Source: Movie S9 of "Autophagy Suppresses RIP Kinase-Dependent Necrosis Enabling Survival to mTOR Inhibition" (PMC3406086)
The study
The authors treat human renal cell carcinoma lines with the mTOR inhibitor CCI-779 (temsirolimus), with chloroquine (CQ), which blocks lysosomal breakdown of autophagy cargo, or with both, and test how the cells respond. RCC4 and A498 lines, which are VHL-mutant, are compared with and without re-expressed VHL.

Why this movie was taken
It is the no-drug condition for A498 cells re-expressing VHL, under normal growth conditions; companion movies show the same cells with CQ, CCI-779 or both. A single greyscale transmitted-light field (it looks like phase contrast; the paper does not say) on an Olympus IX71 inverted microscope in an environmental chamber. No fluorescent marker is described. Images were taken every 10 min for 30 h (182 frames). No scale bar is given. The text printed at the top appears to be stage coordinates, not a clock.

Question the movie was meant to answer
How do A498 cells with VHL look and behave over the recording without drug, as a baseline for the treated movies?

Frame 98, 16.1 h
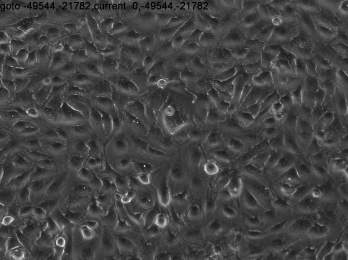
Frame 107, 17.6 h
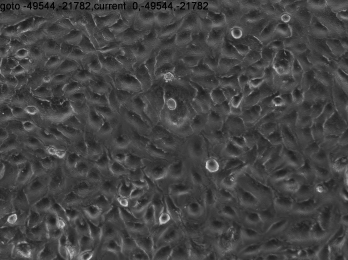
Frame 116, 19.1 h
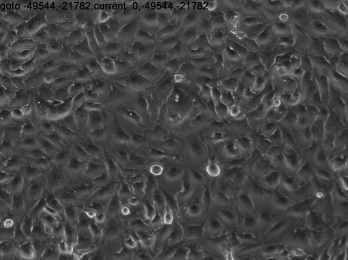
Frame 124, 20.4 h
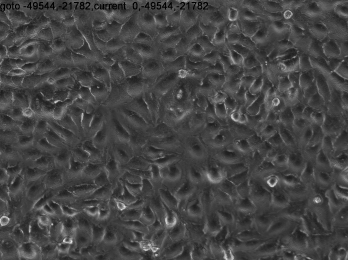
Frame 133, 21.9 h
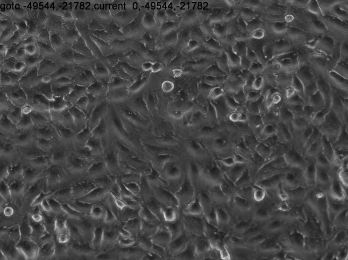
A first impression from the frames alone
The same cell rounds for hours, flattens without visible daughters, then rounds again. Seen: a wedge becomes a smooth sphere by 16.1 h, stays so to 19.6 h, flattens by 21.2 h as one body, draws up again from 22.7 h and is a smooth sphere from about 26.2 h to the end without splitting. Other cells finish division in about an hour or two. Inference: mitotic slippage followed by another attempt is possible, but the gap between roundings looks short for a full cycle. Periodic loss of adhesion, or crowding that squeezes the cell upward, fits as well. Established: prolonged mitosis can end by slippage into tetraploid G1. Repeated reversible rounding would make a rounded-cell count a poor measure of mitosis or death in the companion movies.

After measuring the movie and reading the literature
One undivided cell balls up and flattens repeatedly
In an untreated kidney cancer culture, one cell stayed balled up for nearly five hours, flattened again without any visible daughters, and slowly balled up a second time, but without a DNA or adhesion marker the movie cannot say whether this was failed division or loose attachment.

The cause cannot be tested here: the movie has no chromatin, cyclin or adhesion marker. The shape sequence itself is real, in one cell.

That cell, right of centre, rounds, flattens as one body and rounds again. I followed it frame by frame. It stays in place, shows one dark centre while flat, and no second body is seen leaving. Its ring score is 62-73 at 15.6-19.6 h, 9 at 22.1 h, and about 50-69 from 25.5 h to the end. Drift, repeated frames and field-wide focus or brightness do not explain it. An earlier partial contraction peaks at about 12 h and relaxes.

How common is it? In a census of 23 long ring tracks, at most about 18 cells, one cell shows the full cycle. A second alternates between ring and crescent without fully flattening. Of four other movies, none gave a clean cycle. One chloroquine-treated cell came close, and S1 and most S11 hits were not inspected.

I lean towards non-mitotic contraction linked to weak attachment, about 60%. The early abortive contraction fits, as does the second rounding, which takes 3-4 h against one to three frames in four dividing neighbours. The gap of about three hours is too short for a normal cycle (established knowledge). Interphase rounding after partial de-adhesion is experimentally known (PMC10165398), though there it was induced.

Two measurements go against me. The first rounding takes about five frames, only modestly slower than a mitosis, and makes a sphere of mitotic size. And a cell at the left edge appears to stay round for about 12 h, then blebs violently and resolves into two small bodies, so prolonged rounding in this culture can end in an abnormal division or death. A first, failed mitosis followed by separate rounding therefore remains at about 27%. Crowding as a trigger is inference.

Searched passages of the paper do not discuss the behaviour. Figure S1B nevertheless prints this cell as a bright sphere: its untreated A498+VHL panel matches frame 182, about 30 h, although the caption says 18 h. Figure S2 shows other experiments.

What is left is modest. In this movie, one bright round cell seen in a still was neither dividing promptly nor permanently rounded. That is a caution for rounded-cell counts, not a challenge to the paper's result, whose combination-treated panels show massive cell loss. A live chromatin marker with an adhesion marker would decide between the explanations.

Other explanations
1. First rounding is a prolonged mitosis ending in slippage or failed cytokinesis, then a separate second rounding (adhesion loss or early death). About 27%. For: about 5 h, smooth sphere, fairly quick entry, one body afterwards, and the 12 h round cell with a division-like end. Against: earlier partial contraction, no furrow, no drug. Not excluded.

2. Two mitoses of the same cell, or reversible mitotic exit. About 3%. Against: gap of about 3 h and a slow second entry.

3. Slowly dying cell that briefly respreads. About 6%. For: never flattens again before the end. Against: no blebbing or shrinkage, same size and contrast in both roundings.

4. Cell-in-cell event. About 2%. For: ring plus crescent, frames 152-161. Against: merges, and appears only late; an overlapping fold fits.

5. Different cell or hidden daughter. About 2%; not seen at 348 x 260 pixels and 10 min, but a daughter slipped under neighbours cannot be wholly ruled out.

6. Focus, drift or splice artefact. Under 1%.

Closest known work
Nearest opened: PMC10165398 (passages). Same: interphase cells round up actively after partial de-adhesion, looking like mitotic rounding, and treated cells can respread. Differs: induced by Accutase/EDTA. What is left as new is only an apparently spontaneous, repeated instance in one untreated A498+VHL cell over hours, with the non-mitotic nature unproved.

PMC5505699 (opened, passages): mitotic de-adhesion and rounding leading to entosis; ends in a cell inside another.

PMC7098889 (opened, passages): mechanism of mitotic slippage; no repeat rounding in the passages read.

PMC8496789 (abstract opening only): rounded epidermal cells reintegrate in a fish mutant, in vivo.

PMC4696517 (abstract opening only): mitotic cells squeezed out of confinement return, but divide.

Nine searches showed no report of this exact event; titles and abstract openings only.

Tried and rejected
Automatic recurrence search gave 25 hits in main, 9 in S13, 3 in S11, 24 in S10, 53 in S1. Inspected hits were mostly divisions, debris, persistently round or different cells, so the counts are not used as a frequency. Census of 23 long-ring tracks in main: 1 cell with the full cycle, 1 partial (#1/#5); #8 shrinks to a bright sliver; #2/#10 appears to stay round about 12 h then blebs and splits or dies; #3 is a shorter ring followed by breakup or division. #13 looked like a round cell that flattened, but closer crops show only a crescent-edged cell. The rest stay round or crescent-shaped, end out of view or cannot be classified. First tracker and first mitosis size fit failed and were replaced; one of four mitoses still failed the refit. My earlier claim that both entries are slow was wrong: the first is only modestly slower than mitosis, so I lowered the probability from 75% to 60%. Tetraploidy from size: unsupported. Focus artefact: rejected.

